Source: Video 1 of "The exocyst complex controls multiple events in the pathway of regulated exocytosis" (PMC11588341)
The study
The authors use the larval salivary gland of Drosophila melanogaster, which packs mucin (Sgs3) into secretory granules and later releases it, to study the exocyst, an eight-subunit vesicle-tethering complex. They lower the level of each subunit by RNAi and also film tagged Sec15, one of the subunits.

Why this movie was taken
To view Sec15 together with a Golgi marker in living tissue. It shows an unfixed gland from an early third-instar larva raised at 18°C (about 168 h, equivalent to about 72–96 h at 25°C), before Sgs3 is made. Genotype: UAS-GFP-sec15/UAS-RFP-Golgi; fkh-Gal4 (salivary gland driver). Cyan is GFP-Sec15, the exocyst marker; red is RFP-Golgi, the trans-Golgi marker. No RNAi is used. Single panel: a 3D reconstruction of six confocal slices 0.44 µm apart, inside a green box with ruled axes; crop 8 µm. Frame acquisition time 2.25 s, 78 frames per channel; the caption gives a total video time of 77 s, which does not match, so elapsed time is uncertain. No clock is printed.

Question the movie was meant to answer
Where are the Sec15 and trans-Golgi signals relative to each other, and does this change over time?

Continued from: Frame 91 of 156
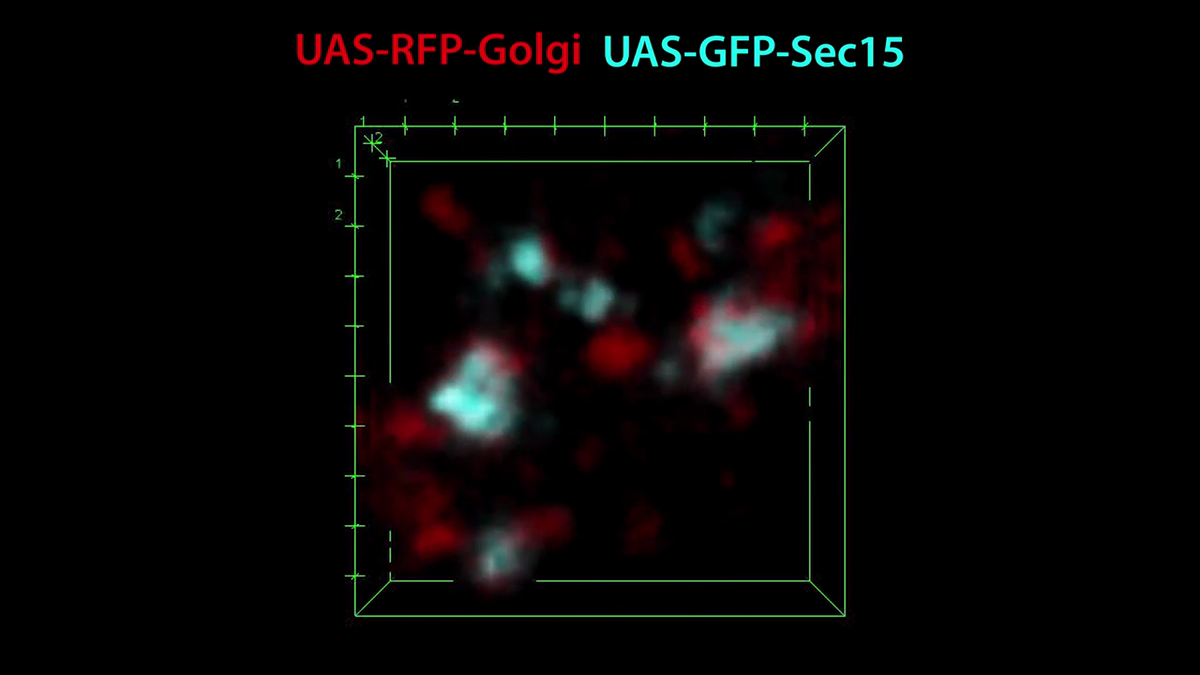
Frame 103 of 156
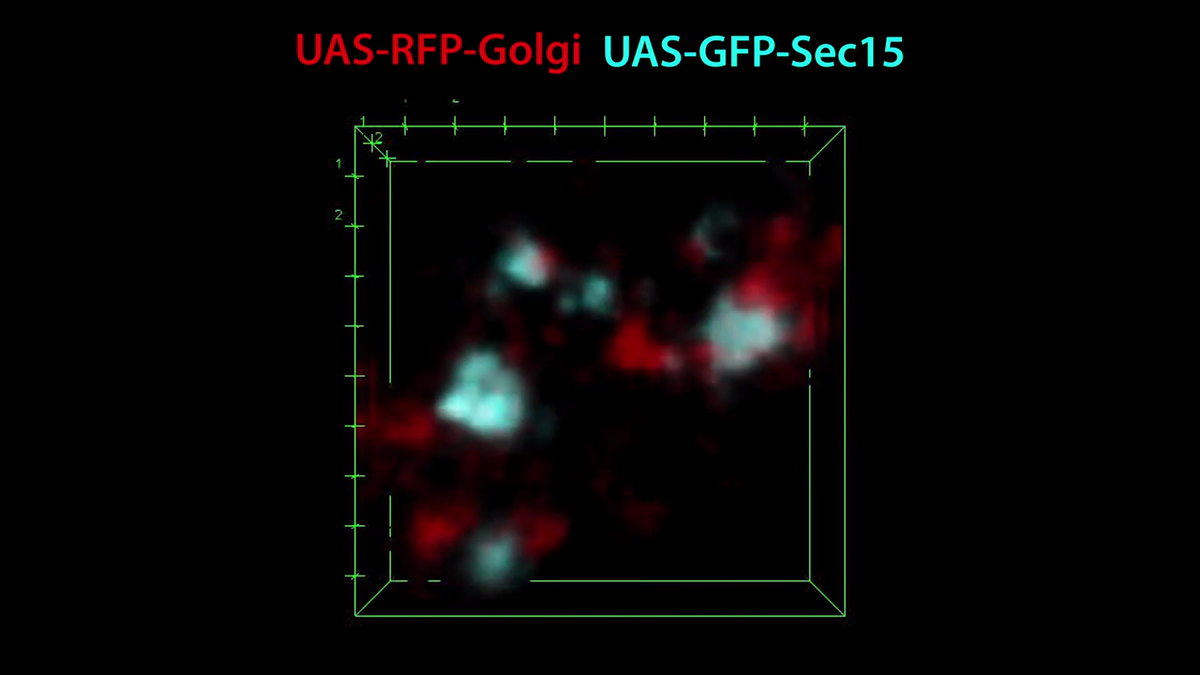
Trans-Golgi membrane switches Sec15 neighbours while most Sec15 bodies stay put, and the clearest switch is beside the chain. The rounded Golgi element there first peaks toward the lower Sec15 body. It then stretches sideways to a small Sec15 body next to the opposite cluster, one that has lain there since the start, and ends angular, with one corner overlapping it. This is a different structure from the faint punctum nearer the chain. Pulling at more than one point, by motors or tethers, could produce the shape, but neither is visible.

At the opposite large cluster, scattered Golgi signal condenses into a spot on the upper edge, which late in the interval gives way to a broader patch as the Sec15 becomes more compact. The largest cluster does the reverse: it loses its Golgi-marked upper edge and its Sec15 lobes fill in.

The Golgi element nearing the upper chain body is briefly joined to it by a dim Golgi trail, then fades within a few time points. Golgi signal on that body's other flank, already present before this, strengthens and partly overlaps it. Membrane may have been passed on at the contact, but a source at another depth is also possible.

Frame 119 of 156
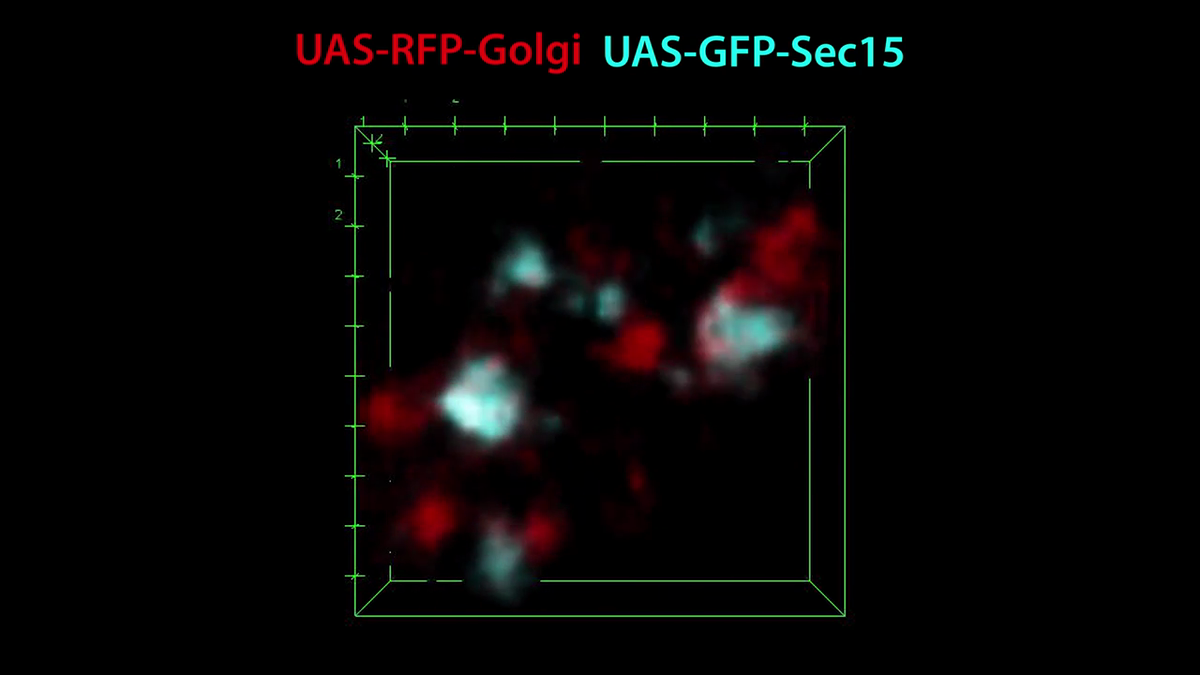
The trans-Golgi element beside the Sec15 chain lets go of the small Sec15 body next to the opposite cluster and turns back toward the chain, another reversible change of neighbour. Its overlapping corner withdraws first, the element rounds up, and late in the interval it broadens close to the lower chain body while extending a short point on its far side. The small Sec15 body is left behind a clear gap, having drifted about 0.3 µm itself.

At the opposite large cluster, Golgi membrane on the upper edge first joins outer Golgi into an oblique band. Most of it then gathers outward, leaving a narrow contact. Mixed signal meanwhile builds on the flank facing the chain, then spreads along it, as the purest Sec15 lies on the far side. This could be interleaving Golgi membrane or overlap in depth.

The overlap on the upper chain body fades. Near the largest cluster and the isolated Sec15 body, diffuse Golgi signal condenses into compact bodies, probably as elements coalesce or round up.

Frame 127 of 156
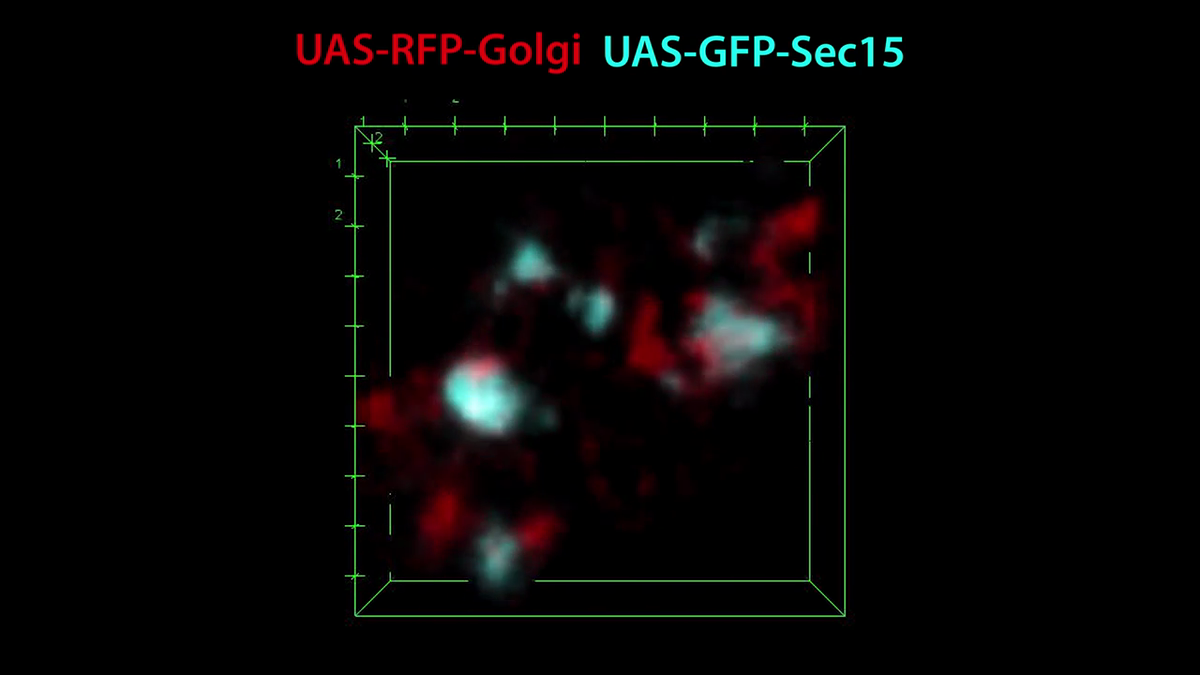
Trans-Golgi membrane re-establishes contact with the small Sec15 body it had just left, so this pairing is also renewable. The element beside the Sec15 chain stretches into an upright, briefly bilobed body, then narrows at the top while its base broadens toward that Sec15 body. Mixed signal appears on the Sec15 before the base reaches it, and Golgi membrane then also links it to the neighbouring large cluster's flank. That membrane may therefore come from the cluster side rather than from this element.

On that cluster, Golgi signal first caps the upper edge, then shifts to the chain-facing side and breaks into separate patches, while the outer Golgi detaches and fragments. The Sec15 body persists as its Golgi border is rearranged. A Golgi cap also becomes distinct on the largest cluster's upper edge.

A faint, hooked Golgi strand about 2 µm long briefly runs through the open cytoplasm. It starts at the edge of a small Sec15 satellite beside the largest cluster and passes close to a compact Golgi spot, then parts from the satellite and breaks into dim spots. It is probably a short-lived tubule, though aligned vesicles could look alike.

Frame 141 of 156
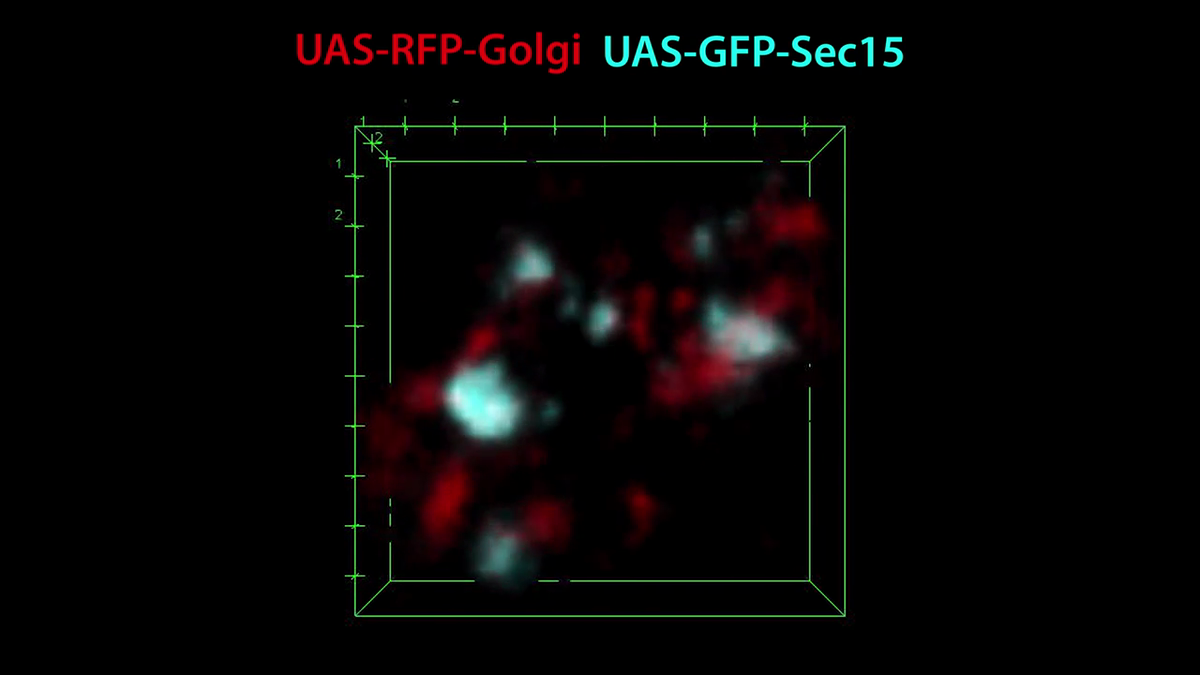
Trans-Golgi membrane loads onto one Sec15 site while peeling off another, so association and release run side by side. The small Sec15 body next to the opposite cluster takes on mixed signal early and is then dominated by Golgi signal, while its own Sec15 falls to a trace within a Golgi band under the cluster. Golgi membrane may have engulfed or covered it, or its Sec15 may have been lost. Meanwhile the upright element beside the chain loses its broad base and shrinks to a thin, dim strand. Its membrane may have joined that band. The lower chain body briefly gains mixed signal.

On the largest cluster, the Golgi cap rises into a peak, then leans out late as an oblique process about 0.7 µm long, still touching at its base. This looks like membrane being pulled away, though the puller is unseen. Golgi also gathers on that cluster's outer flank, and the cluster's Sec15 is bridged for a time to its small satellite, then separates again.

In the open cytoplasm, the dim strand remnants fade, and a compact, hooked Golgi body brightens near one of them without a visible Sec15 partner. Proximity to Sec15 is therefore common but not obligatory.

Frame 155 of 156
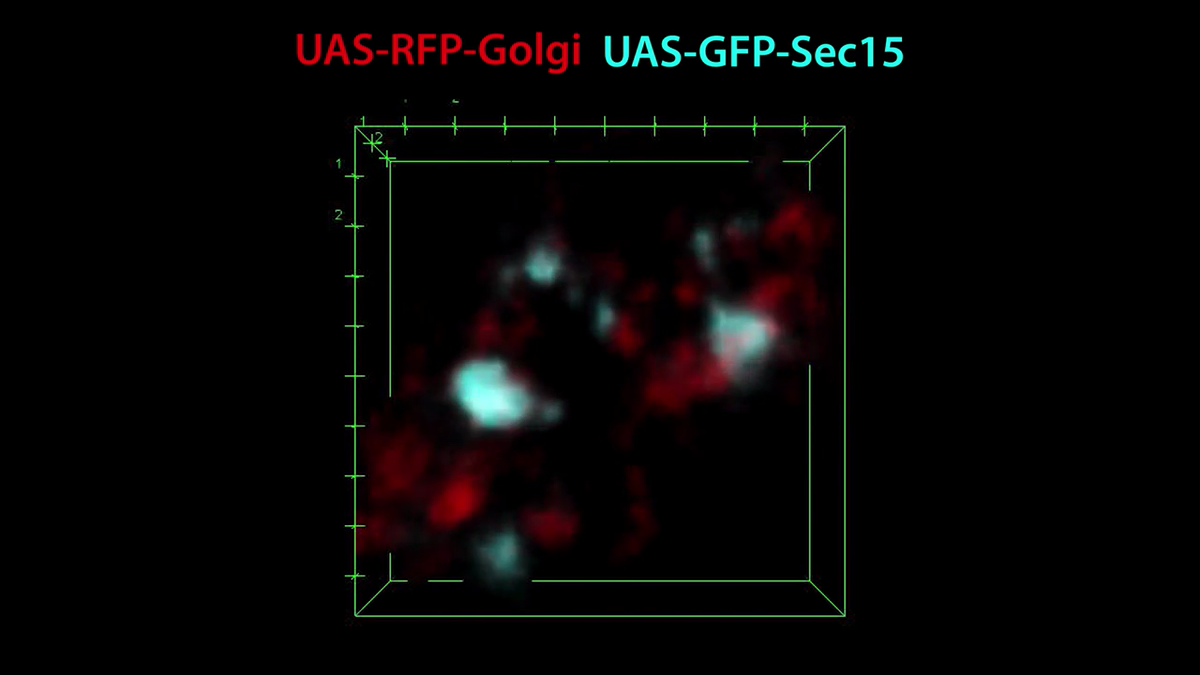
Trans-Golgi membrane lets go of the largest Sec15 cluster while returning to the lower chain body, so contacts are still being exchanged as the movie ends. The oblique process on the largest cluster shrinks to a dim, detached spot, and Golgi on its outer flank recedes. That cluster's Sec15 stretches toward its small satellite and rejoins it by a bridge stronger than the earlier passing one, perhaps beginning coalescence, though blur could also span the gap.

The thin Golgi strand beside the chain first contracts into a compact body, then ends against the lower Sec15 body, which has narrowed and dimmed; the faint bridge between the chain's bodies is now nearly gone. The opposite cluster notches, then compacts, keeping its Golgi band. A trace of the small Sec15 body persists in that band until just before the end.

In open cytoplasm, the hooked Golgi body dims, then ends as a beaded strand almost 2 µm long, consistent with renewed tubulation or a row of vesicles.

Since the start, GFP-Sec15 has dropped by about 40% and RFP-Golgi by about 20%, most around the chain, through bleaching, loss or movement in depth. Sec15 and trans-Golgi remain close throughout, with borders that shift and RFP signal on the Sec15 bodies themselves. This supports recurrent proximity, but does not show that Sec15 tethers the Golgi.

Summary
Before Sgs3 synthesis begins, the salivary gland cell keeps Sec15-rich bodies beside scattered trans-Golgi elements. The two differ in mobility: the large Sec15 clusters shift only about half a micrometre or less, while trans-Golgi membrane extends, rounds up and regroups around them. Times are given as frames because elapsed time is uncertain (caption 77 s; 78 × 2.25 s is about 175 s); each time point fills two frames, giving 77 distinct images.

A Golgi element abuts the Sec15 chain at frame 1, sends out an arm by 13, pulls away by 43 and regains contact by 69. It reaches a small Sec15 body beside the opposite cluster by 103, leaves it by 119, and Golgi membrane is back there by 127, nearly hiding it by 141. Another Golgi element enters, pauses, and briefly joins the upper chain body near 93. The Sec15 chain loses its middle link near 43, but a third body is back by 55; the bodies stay in line while the bridge between them fades late. At the end, Golgi membrane again borders the lower chain body and the opposite cluster, but has largely left the largest cluster's edge (155). Motors or weak tethers could drive this exchange, but neither is visible.

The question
The distinct trans-Golgi elements lie mostly beside the Sec15 bodies, and this neighbourhood persists while individual contacts change. Frame 1 shows the adjacency; frames 43, 69, 119 and 155 show contact lost and regained beside the chain. Overlap on the large clusters moves between flanks (35, 91, 119). Overlap is not confined to borders: RFP signal covers most of each Sec15 body throughout, most strongly on the opposite cluster. A companion reconstruction of the same genotype, with finer depth sampling (Video 2), shows Sec15 bodies almost free of RFP signal with Golgi pressed against their sides, so much of the overlap here may come from depth or crosstalk.

The movie answers the question partly. Recurrent proximity is clear, but six slices 0.44 µm apart cannot separate true contact from overlap in depth, and some elements may have been swapped between frames. GFP-Sec15 falls by about 40% and RFP-Golgi by about 20%. Sec15 is overexpressed, only one small region is shown, and nothing here tests whether Sec15 tethers Golgi membrane.

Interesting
1. The large Sec15 clusters stay nearly put while Golgi membrane reshapes. They could be Golgi-associated recycling endosomes, which in Drosophila cells sit on the trans side of Golgi stacks and separate and return (PMC7202783), or be held by a scaffold. Confidence is high for the mobility difference, low for identity or anchoring. Test: image endogenously tagged Sec15 with Rab11, cis-Golgi and ER-exit-site markers, and acutely disrupt microtubules or actin.

2. Sec15 bodies appear to merge and divide: the chain's middle link vanishes (43) and a third body reappears (55), and a satellite is bridged to the largest cluster, released and bridged again (133, 141, 155). They could be vesicle clusters, fusing membranes or overexpression aggregates. Confidence is moderate. Test: correlative electron microscopy, FRAP, and knock-in Sec15 at normal levels.

3. Golgi strands about 2 µm long form in open cytoplasm. One runs from the edge of a small Sec15 satellite (123); another arises from a Golgi body with no visible Sec15 partner (155). They may be trans-Golgi tubules or vesicle rows, and it is unclear whether Sec15 matters for them. Confidence is moderate that they form, low on their identity. Test: faster super-resolution imaging with a microtubule marker, comparing strand frequency after Sec15 RNAi.

